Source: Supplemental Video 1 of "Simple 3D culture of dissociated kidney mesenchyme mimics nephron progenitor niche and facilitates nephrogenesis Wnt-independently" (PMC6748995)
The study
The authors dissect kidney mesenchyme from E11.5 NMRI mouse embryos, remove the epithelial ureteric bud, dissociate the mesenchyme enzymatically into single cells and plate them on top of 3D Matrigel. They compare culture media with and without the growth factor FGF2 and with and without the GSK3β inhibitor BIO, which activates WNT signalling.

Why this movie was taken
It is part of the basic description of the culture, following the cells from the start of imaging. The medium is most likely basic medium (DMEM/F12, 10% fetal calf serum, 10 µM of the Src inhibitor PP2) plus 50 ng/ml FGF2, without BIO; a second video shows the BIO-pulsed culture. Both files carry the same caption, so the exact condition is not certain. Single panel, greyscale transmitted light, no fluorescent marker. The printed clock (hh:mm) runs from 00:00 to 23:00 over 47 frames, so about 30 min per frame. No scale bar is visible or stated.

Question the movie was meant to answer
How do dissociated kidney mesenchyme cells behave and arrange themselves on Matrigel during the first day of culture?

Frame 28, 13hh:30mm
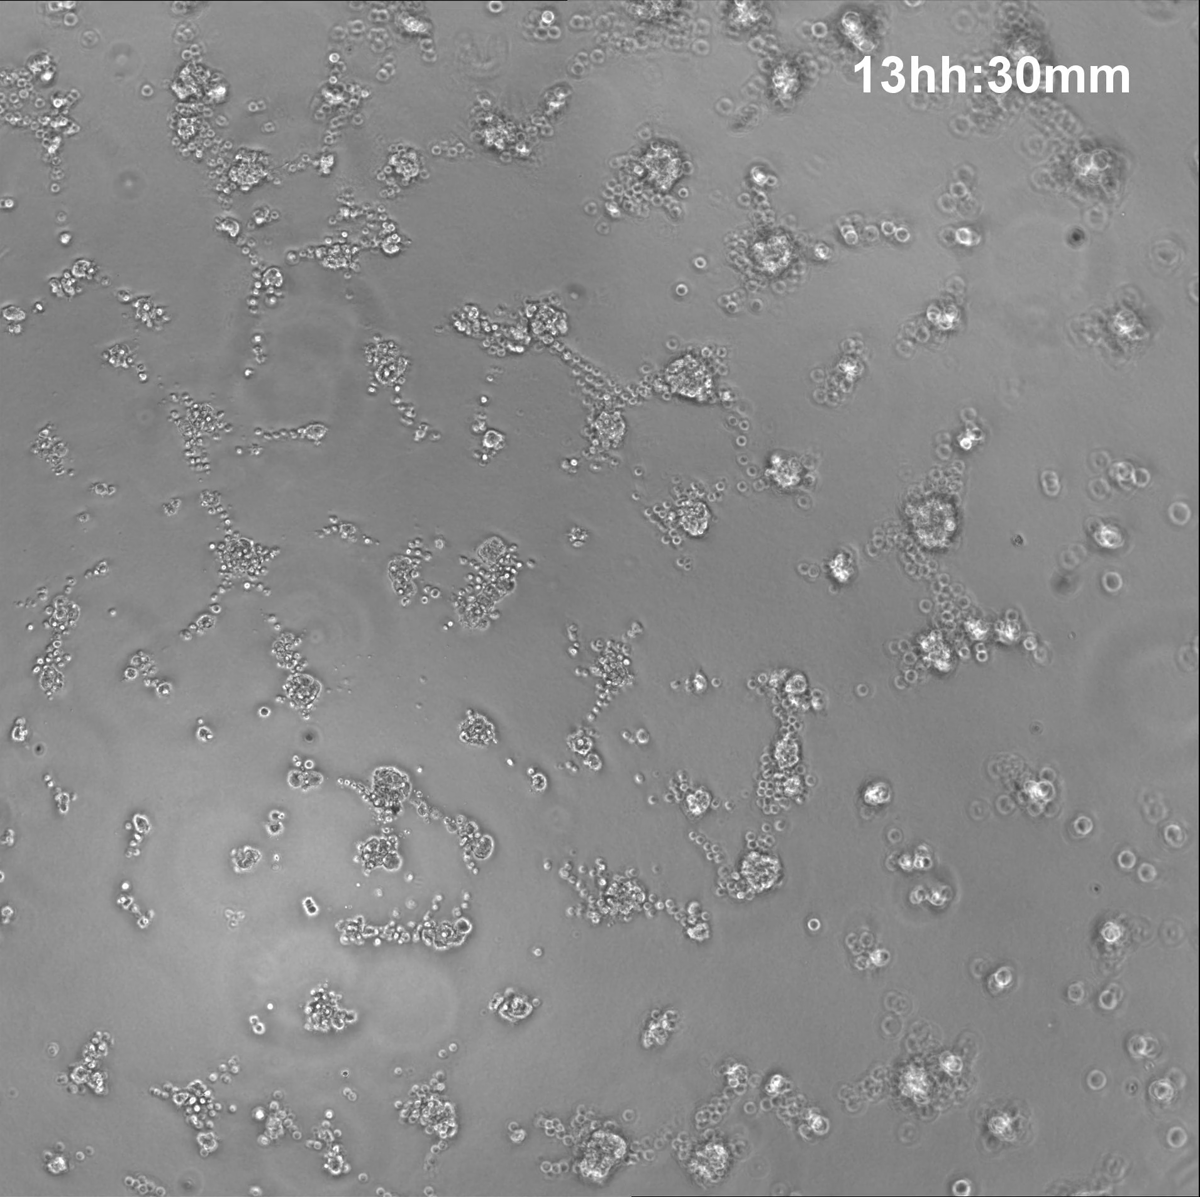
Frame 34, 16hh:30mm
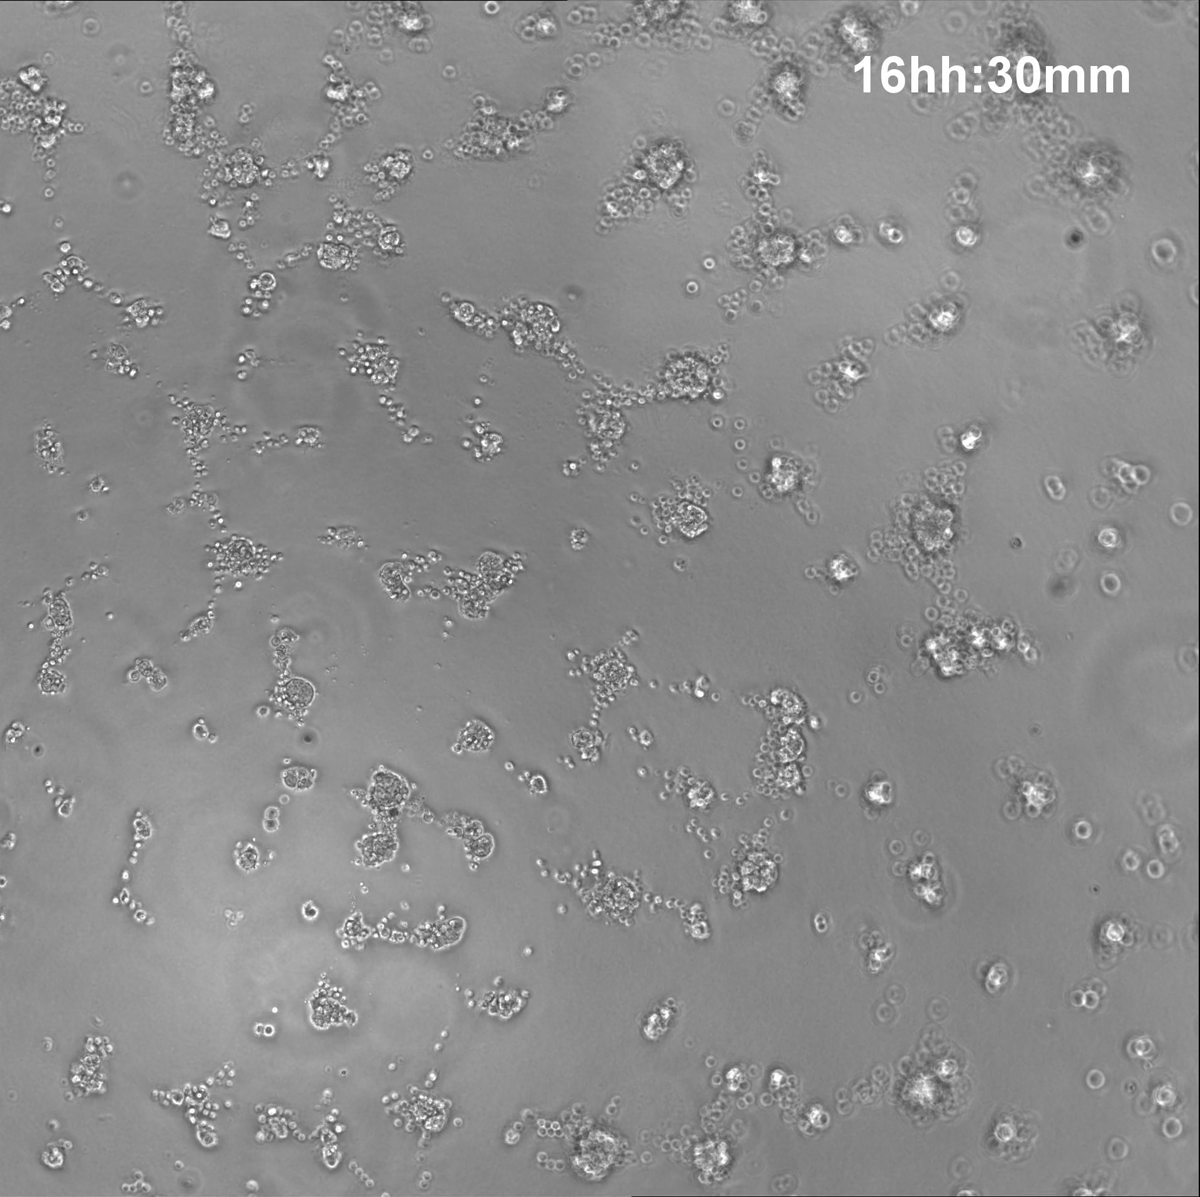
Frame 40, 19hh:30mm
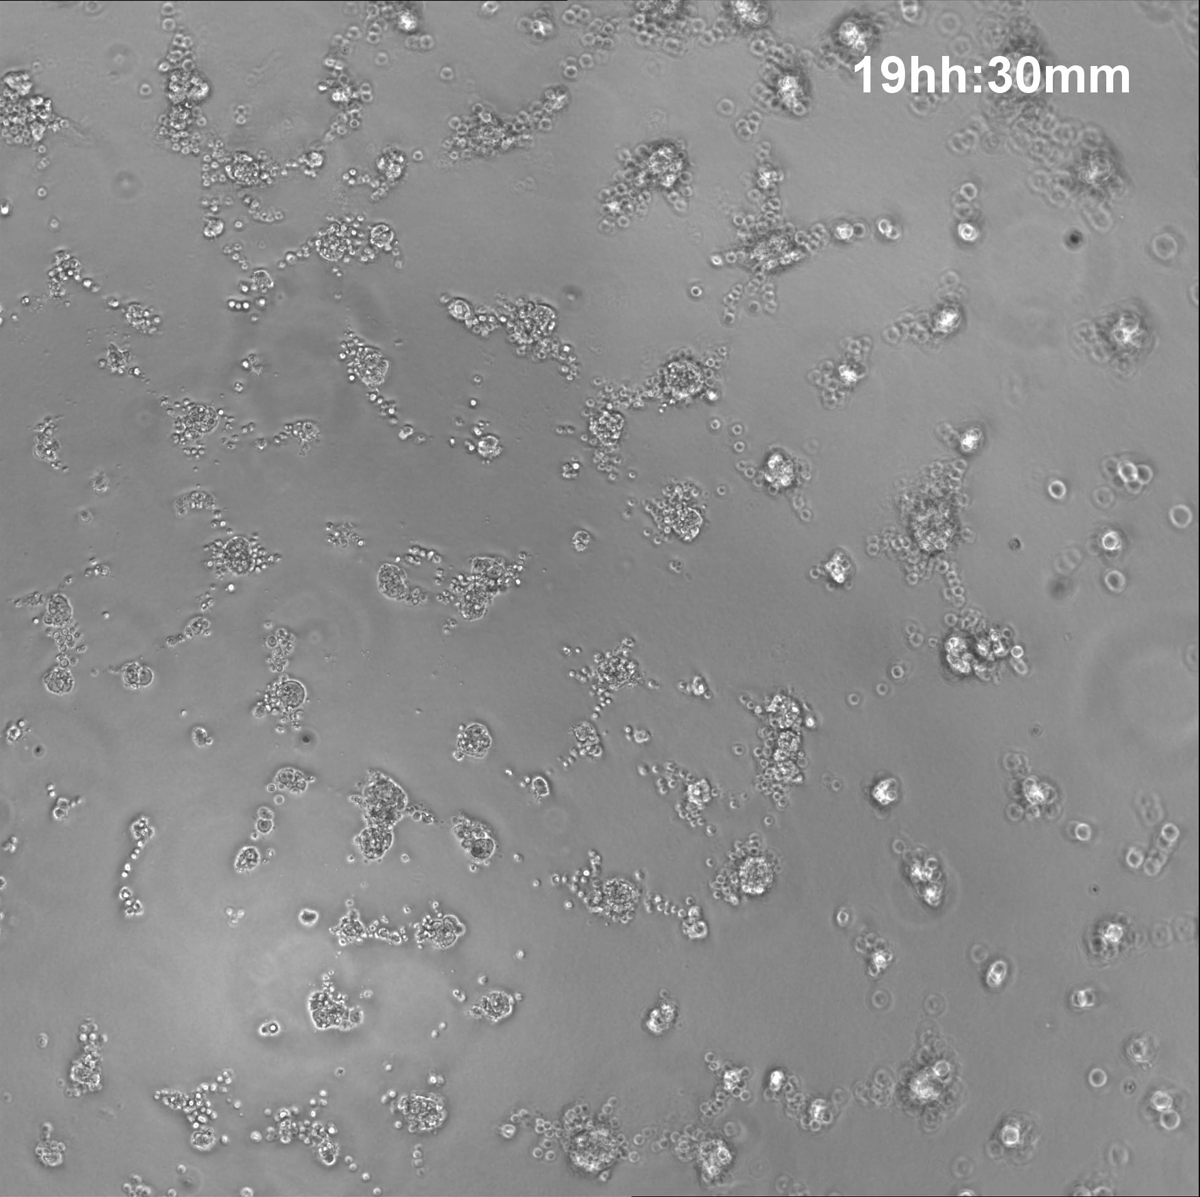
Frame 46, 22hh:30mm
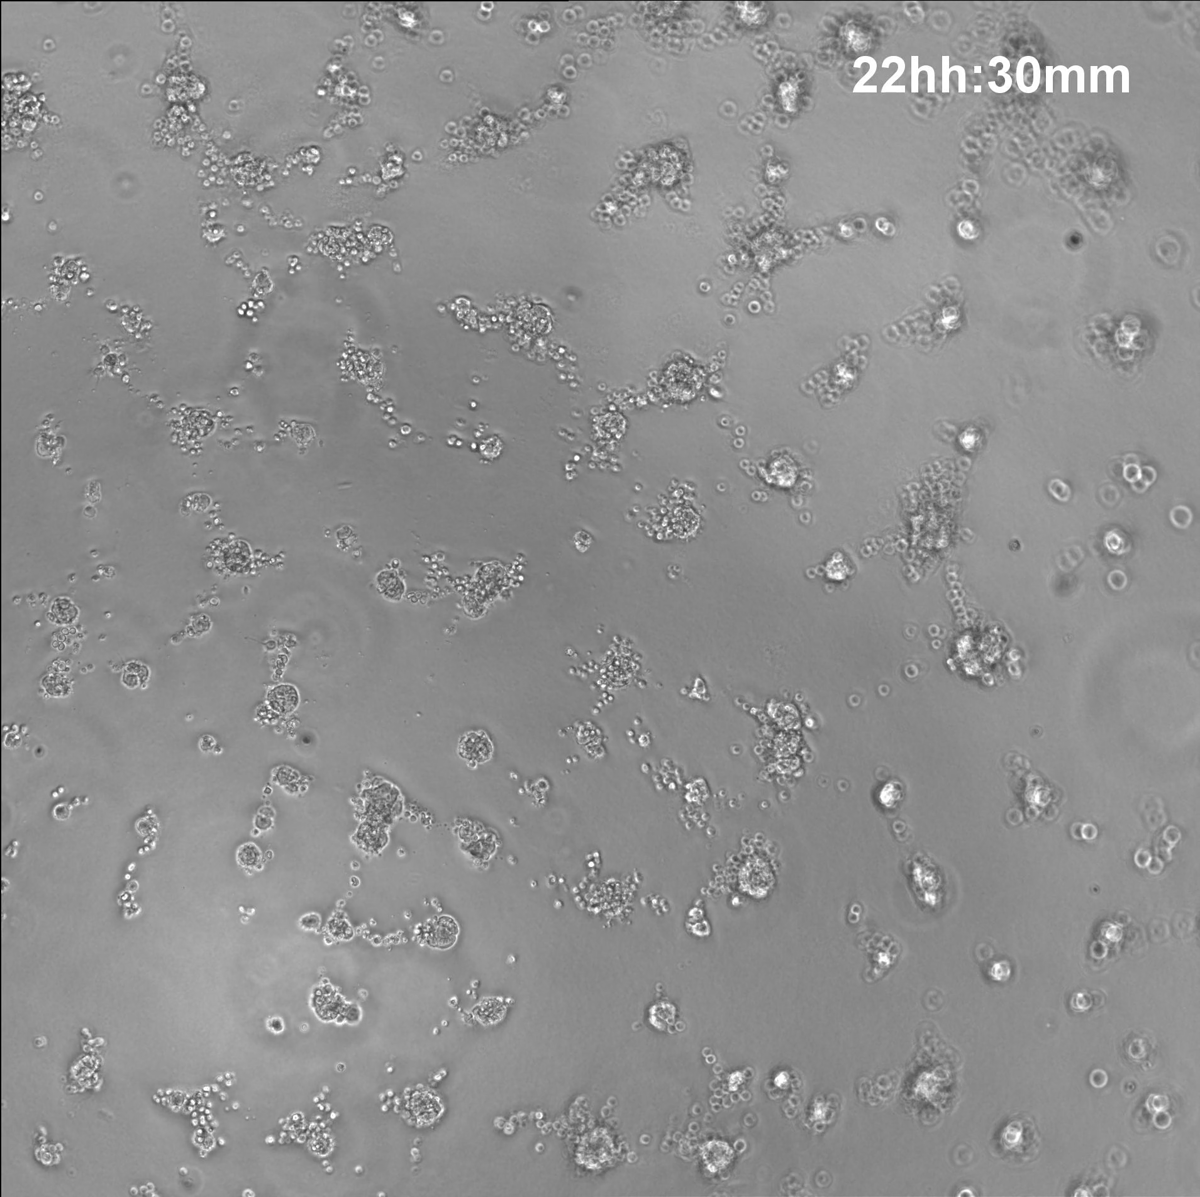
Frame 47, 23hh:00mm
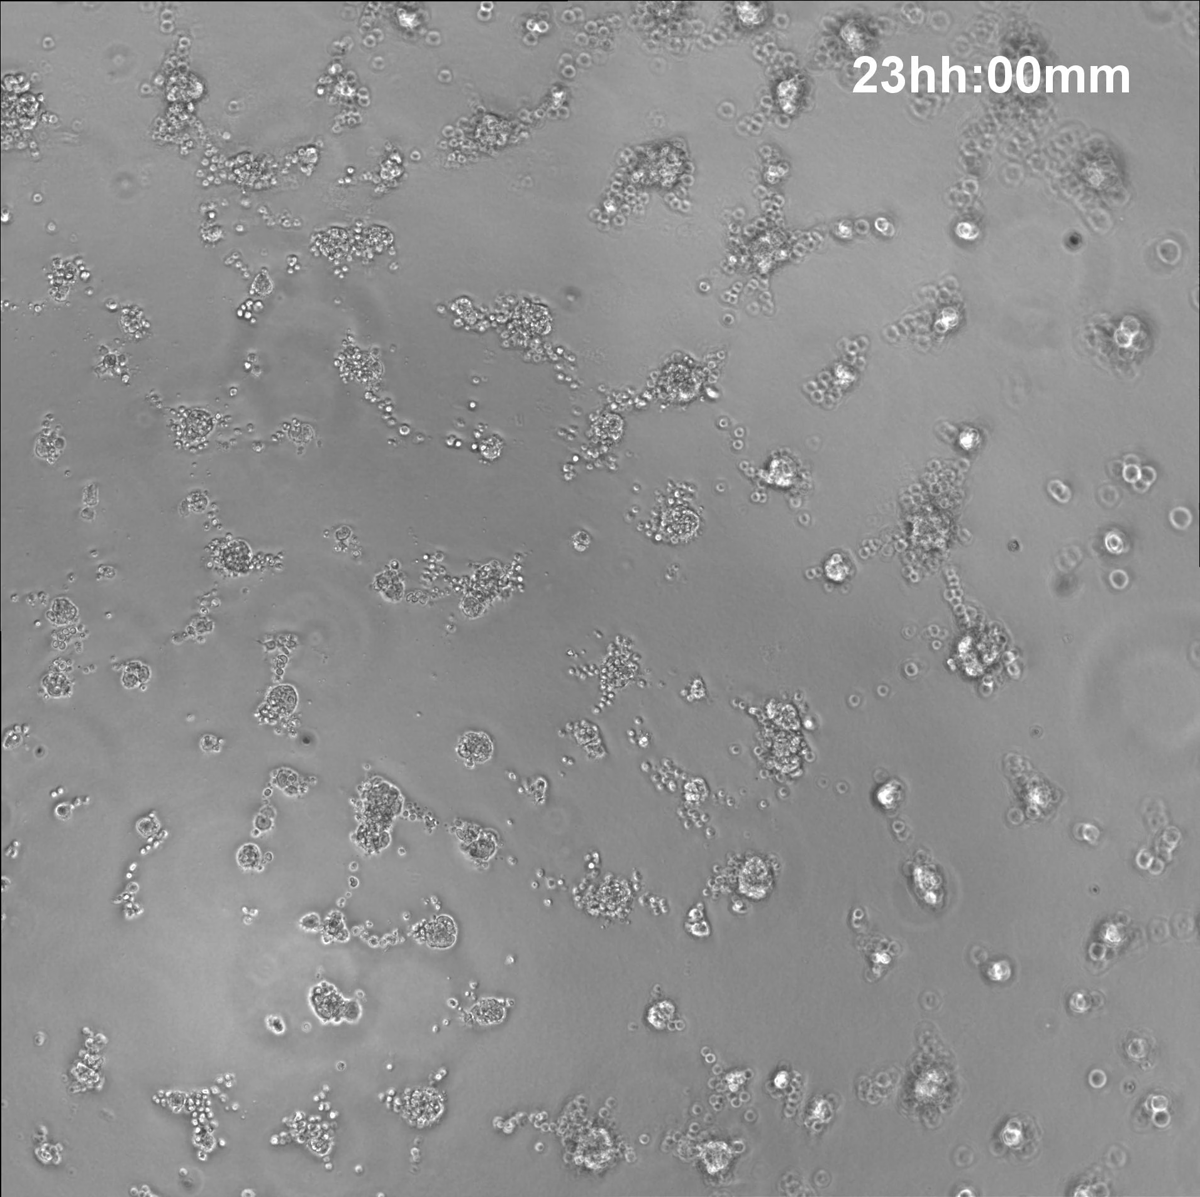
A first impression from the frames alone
One aggregate sorts into a smooth sphere and a one-sided cap of loose cells, and stays that way. Seen: between 13:30 and 16:30 part of the aggregate becomes a round body with a continuous smooth edge and fine-grained interior, while loose round cells collect on one flank. The asymmetry is still present at 23:00, so it is a stable state. Known: differential adhesion or cortical tension can separate cell types, and partial engulfment gives a side-by-side arrangement. Inference: nephron progenitors may separate from stromal cells, or healthy cells may exclude dying ones. Stable one-sided capping suggests a definite difference in cohesion, not simply late arrival.

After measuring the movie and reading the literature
Kidney cell clump rounds up, loose cells left-sided
In one clump of cultured mouse kidney cells a smooth ball formed while loose bright cells gathered on its left, and because most clumps in that movie moved left and had their loose cells on the left, the side was probably set by something shared across the dish rather than by cell type.

What cannot be tested comes first: the movie has no lineage marker, death dye, cadherin stain or z-stack, so the identity of the loose cells and the cause are open.

The event itself is real, in the 1 aggregate described. At 11:30 bright round cells cover a clump of kidney mesenchyme. A smooth rim appears on its right at 12:30-13:30, and by 16:30 a round body carries loose cells only on its left and lower left. Bright spots inside fell from 6-7 to 0-1 while 11-20 remained outside; the left share rose from 8 of 16 to 11 of 13 at 16:30 and 16 of 18 at 21:00. Drift and focus do not explain it.

It is less stable than claimed. A cell or small clump joins the cap at 17-17.5 h, the left share ends at 12 of 17, and the cap tightens into a knot by 23:00.

How common is it? At 23:00, 4 of 22 aggregates show a clear body and one-sided cap, 6 of 22 possibly, 12 of 22 not; in the second movie 0 of 13 are clear (unblinded). That movie is denser and probably WNT-activated, so it is not a clean control.

The decisive measurement concerns the side. Loose cells lie mostly to the left in 18 of 22 aggregates, and 20 of 22 aggregates moved left between 16:30 and 23:00 while the stage shift was 0.3 pixels. The second movie shows no such bias (7 left, 5 right). A difference between cell types could separate cells but would not choose the same side throughout a field. The side is therefore more likely set by a shared cue, such as a sloping gel or collective pulling. The cue is not identified, and linked neighbours are not independent.

Some difference in cohesion still seems likely, because the interior cleared before the arrival. With 57.4% viability at 72 h, weakly attached or dying cells left outside a compacting ball is my preferred reading (about 60%). Lineage sorting (about 20%) gains some support from side-by-side SIX2 and MEIS1/2 domains at 72 h and one-sided SIX2 clusters at one week, but those are compact spheres days later.

The paper reports spheres within 17 h and neighbouring lineages, not this intermediate. The nearest known case is cadherin-mutant stem-cell aggregates, where 82% border rather than envelop. Little is left as new: one described intermediate and a field-wide bias that is probably a property of the dish.

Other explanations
1) Lineage sorting with partial engulfment. FOR: at 72 h in FGF2, SIX2+ patches with MEIS1/2+ cells beside them, some as crescents; at one week some spheres have SIX2+ cells on one side (Fig 4A; Supplemental Fig 6A,D). AGAINST: those are compact spheres days later, not loose cells at 16 h; lineage sorting alone does not predict the same side in 18 of 22 aggregates. About 20%.
2) Late arrival and traction only, no cohesion difference. FOR: joining cell/clump, movement toward the cap. AGAINST: the interior clears before that arrival. About 15% alone; likely contributes.
3) Focal-plane or lighting artefact, or rolling. FOR: one focal plane, field visibly out of focus on the right, shared right-hand smooth rim. AGAINST: focus steady, spot counts shift sides over time, rim lasts 6.5 h. About 5%.

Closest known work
Nearest: PMC3925315 (opened, passages): E- and N-cadherin-null ES cell aggregates border without enveloping in 82%; same side-by-side geometry, but known genotypes and compact aggregates.
PMC6748995 (source, opened): same culture; spheres by 17 h and neighbouring lineages; no timing or side.
PMC7788919 (opened, passages): live sorting of ES cells, pattern changes with time.
PMC11463967 (opened, passages): nephron progenitor aggregation and sorting depends on cadherins/catenins after WNT activation.
PMC6281319 (opened, passages): nephron and interstitial progenitors intermix without Wnt11 in the kidney.
Left as new: only the description of this intermediate in one aggregate and the shared left bias, probably a property of the dish.

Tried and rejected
My earlier impression that caps face different ways was wrong and is withdrawn: hand-placed counts show a left bias. First circle-fit script returned nothing; rerun on a crop. Automated circle survey of 22 + 13 aggregates rejected because its overlay shows misplaced circles; it gave low common direction in the main movie (0.22, toward upper left), median polarity lower in the main movie (0.19) than in the other (0.34), and no alignment with distant neighbours (mean cosine -0.04); these went against one-sidedness and against neighbour traction but are unreliable. Motion estimates in the other movie are scattered and less reliable because aggregates fuse and move far. Alternative aggregates for the location checked. Literature searches for kidney progenitor/stroma sorting or dead-cell exclusion gave no direct match.

